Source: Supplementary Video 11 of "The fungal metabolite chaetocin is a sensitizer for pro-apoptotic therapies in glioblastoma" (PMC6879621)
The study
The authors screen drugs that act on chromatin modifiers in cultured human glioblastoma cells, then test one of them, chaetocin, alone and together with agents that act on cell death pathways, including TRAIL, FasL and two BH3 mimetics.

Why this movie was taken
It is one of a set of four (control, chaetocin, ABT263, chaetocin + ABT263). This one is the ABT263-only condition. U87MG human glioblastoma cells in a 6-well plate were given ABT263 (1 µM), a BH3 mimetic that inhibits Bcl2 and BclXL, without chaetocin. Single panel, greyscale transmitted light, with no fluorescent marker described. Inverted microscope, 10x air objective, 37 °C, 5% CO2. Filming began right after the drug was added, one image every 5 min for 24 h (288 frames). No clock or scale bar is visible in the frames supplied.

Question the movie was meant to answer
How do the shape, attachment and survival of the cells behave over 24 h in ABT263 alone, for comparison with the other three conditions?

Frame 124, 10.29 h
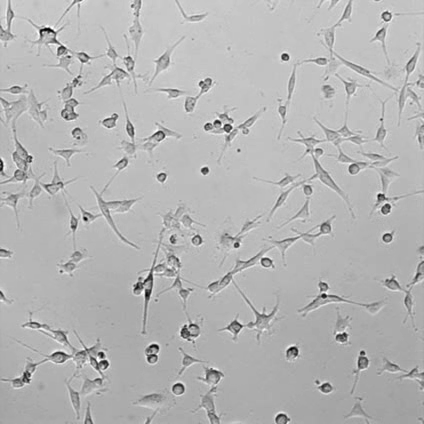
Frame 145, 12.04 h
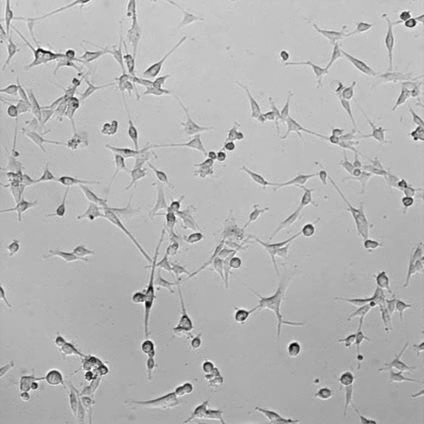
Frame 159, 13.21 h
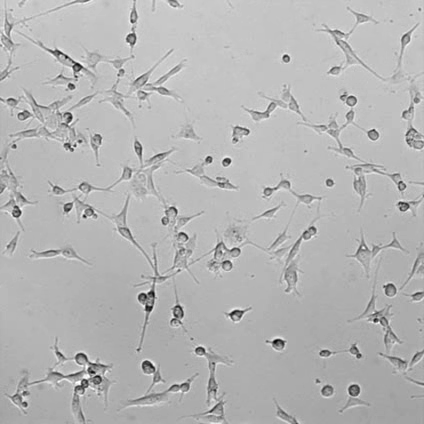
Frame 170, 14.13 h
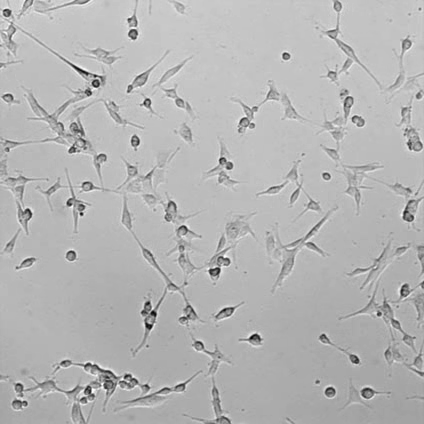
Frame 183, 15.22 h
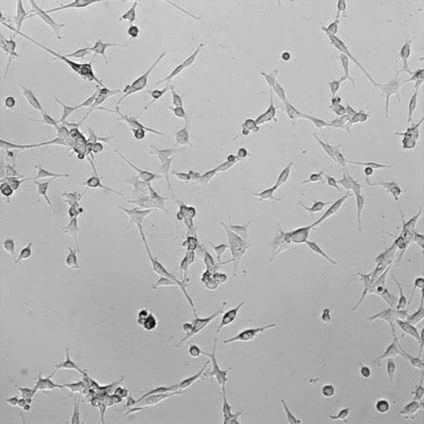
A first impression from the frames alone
A cell stays round and nearly immobile for about 10 h without visible division, then abruptly condenses and fragments. From about 9.5 h a compact round cell sits at almost the same spot in every sheet frame to about 19.2 h, far longer than the round-to-pair transitions elsewhere in this culture. By 19.5 h it darkens sharply with little change in size, and by 20.8-21.1 h it is in dense lobes. Known from other work: Mcl1 falls during prolonged mitotic arrest, and cells then depend more on BclXL. One guess is therefore that ABT263 exposes cells that stall in mitosis or fail to re-attach, which could give sporadic deaths in an otherwise dividing population. A cell that never attached, or anoikis, is an equally simple explanation.

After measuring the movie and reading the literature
A rounded cell waits ten hours, then dies
In the drug-treated dish one previously spread glioblastoma cell pulled in its arms, sat as a ball for about ten hours without dividing and then shrank and broke up; one of eleven long-rounded cells in two untreated dishes ended in a similar way, so this single event does not show that the drug or a stalled division was the cause.

The missing tests come first: there is no marker for chromatin, caspase or adhesion, and fates were scored by eye from sparse frames. The following concerns one cell.

The observation holds. One of 16 long-rounded runs shown from the ABT263-only movie clearly stays round, does not divide, then condenses and breaks up as an isolated cell. Tracking shows one cell throughout, without repeated frames or drift that could explain it.

The cell was not a floater. It was spread, with processes and a strand to a dark neighbour, from about 3.3 to 8.8 h, and had rounded by 9.3 h. Small processes returned near 10 and 12 h. From about 14 h it was stiller, positional scatter falling from 2-2.6 to about 1 pixel or less, and its diameter crept from 9.9 to 11.0 pixels. At 19.3 h it darkened and shrank within one to three frames; lobes were present by about 20 h.

Ten hours of mitotic arrest does not fit a cell that extends processes. Arrest limited to the last five hours remains possible. Diameter, inner contrast and, for a while, darkness match two dividing cells, a band appears at frames 169-173, and one divider seems also to have had a rounded body with a tail for some hours before dividing. Against it, the interior later becomes paler with an off-centre spot, the outline stays rougher, and the dividers were fully round for only about 1.3 and 2.1 h.

The comparison movies do not support a drug effect. Of 11 long-rounded runs in two untreated movies, one becomes dark and lobed after at least 10.7 h, although its history is unknown and neighbours cover part of the change. One divides after about 7.5 h and one blebs just before the movie ends. The clean match is not in the matched control. In ABT263, five of 16 runs re-spread or regain processes. Runs of 6 h or more are commoner in ABT263 than in its control (11 against 3), which goes against my reading, but detection rates differ and each condition is one field.

The paper's Fig. 3G-H shows flat ABT263-only cell number and no single-cell fates. The nearest opened paper, PMC5008013, finds BclXL inhibition mild alone and lethal with imposed mitotic arrest; no arrest was imposed here.

Most likely this is sporadic apoptosis of an already retracted cell. Its cause is untested and ABT263 involvement unproven.

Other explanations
1. Mitotic delay only in the last ~5 h (from about 14 h), then death in mitosis, helped or not by ABT263 (about 25%). FOR: processes cease; cell smooth and still; diameter within the range of dividing cells; interior darkness at frames 169-181 (-62) and later inner contrast sd (28-30) like the dividers (-58 and -52; 31 and 28); a bar-like band at frames 169-173. Also, the divider beside the target seems, in stills, to have had a rounded body with a tail from about frame 131, some 4 h before it became fully round and divided, so early retraction with processes can precede a division. AGAINST: the band is transient; after about frame 193 the body is paler (-42) with an off-centre spot; roughness stays above the dividers; the two dividers were fully round for only about 1.3 and 2.1 h. A control cell was round for ~7.5 h before dividing, so long rounding before division does not need ABT263.
2. Mitotic arrest for the whole 10 h (under 5%): contradicted by processes at 10-12 h.
3. Never-attached cell: contradicted by frames 40-106.
4. Anoikis in the strict sense (about 10%): spread shape was lost, but the cell stayed in place and adhesion was not measured.
5. Swap or frame artefact: excluded.
6. Imaging stress in all wells: possible contributor, untested.

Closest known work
Nearest opened paper: PMC5008013 (passages). Time-lapse fate profiling in RKO cells: BclXL inhibition (WEHI-539) is relatively benign alone but raises death in or after mitosis when a mitotic blocker is present; it cites Navitoclax accelerating apoptosis in drug-induced arrest. Same: single-cell timing of death under a BH3 mimetic. Differs: imposed arrest and caspase reporter there; neither here. What is left as new: only one unlabelled example, in U87MG with ABT263 alone, of rounding ~10 h before death; no mechanism. PMC9587994 (opened at passages): ABT-263 and WEHI-539 in glioma stem cells, population death; no single-cell rounding in the passages read. PMC3129452: tried, not in the open collection. PMC9520339, PMC5095668, PMC9423707: seen as search results only, not opened.

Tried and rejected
First area tracker gave no output; rewritten, but its area drops late because the pale side of the cell falls outside the threshold, so edge diameter from radial profiles was used. First population detector gave no output; the Fourier version finds the target in all sampled frames from 115 to 251. Counts across movies were not tested statistically because sensitivity depends on optics (14.6 to 46.4 detections per frame) and loose tracks include cells with processes. A second ABT263 body round for ~10 h (57,285) is small, dark and later picked up by a neighbour; its fate is unresolved and it is not counted as a replicate. A control cell at (343,150), round about 3.8 h, blebbed violently and the site then held a spreading cell; under the 4 h limit, so not in the 11. A blinded, full-rate fate score of every long-round cell, and death rates per condition, were not done; no calls remained.

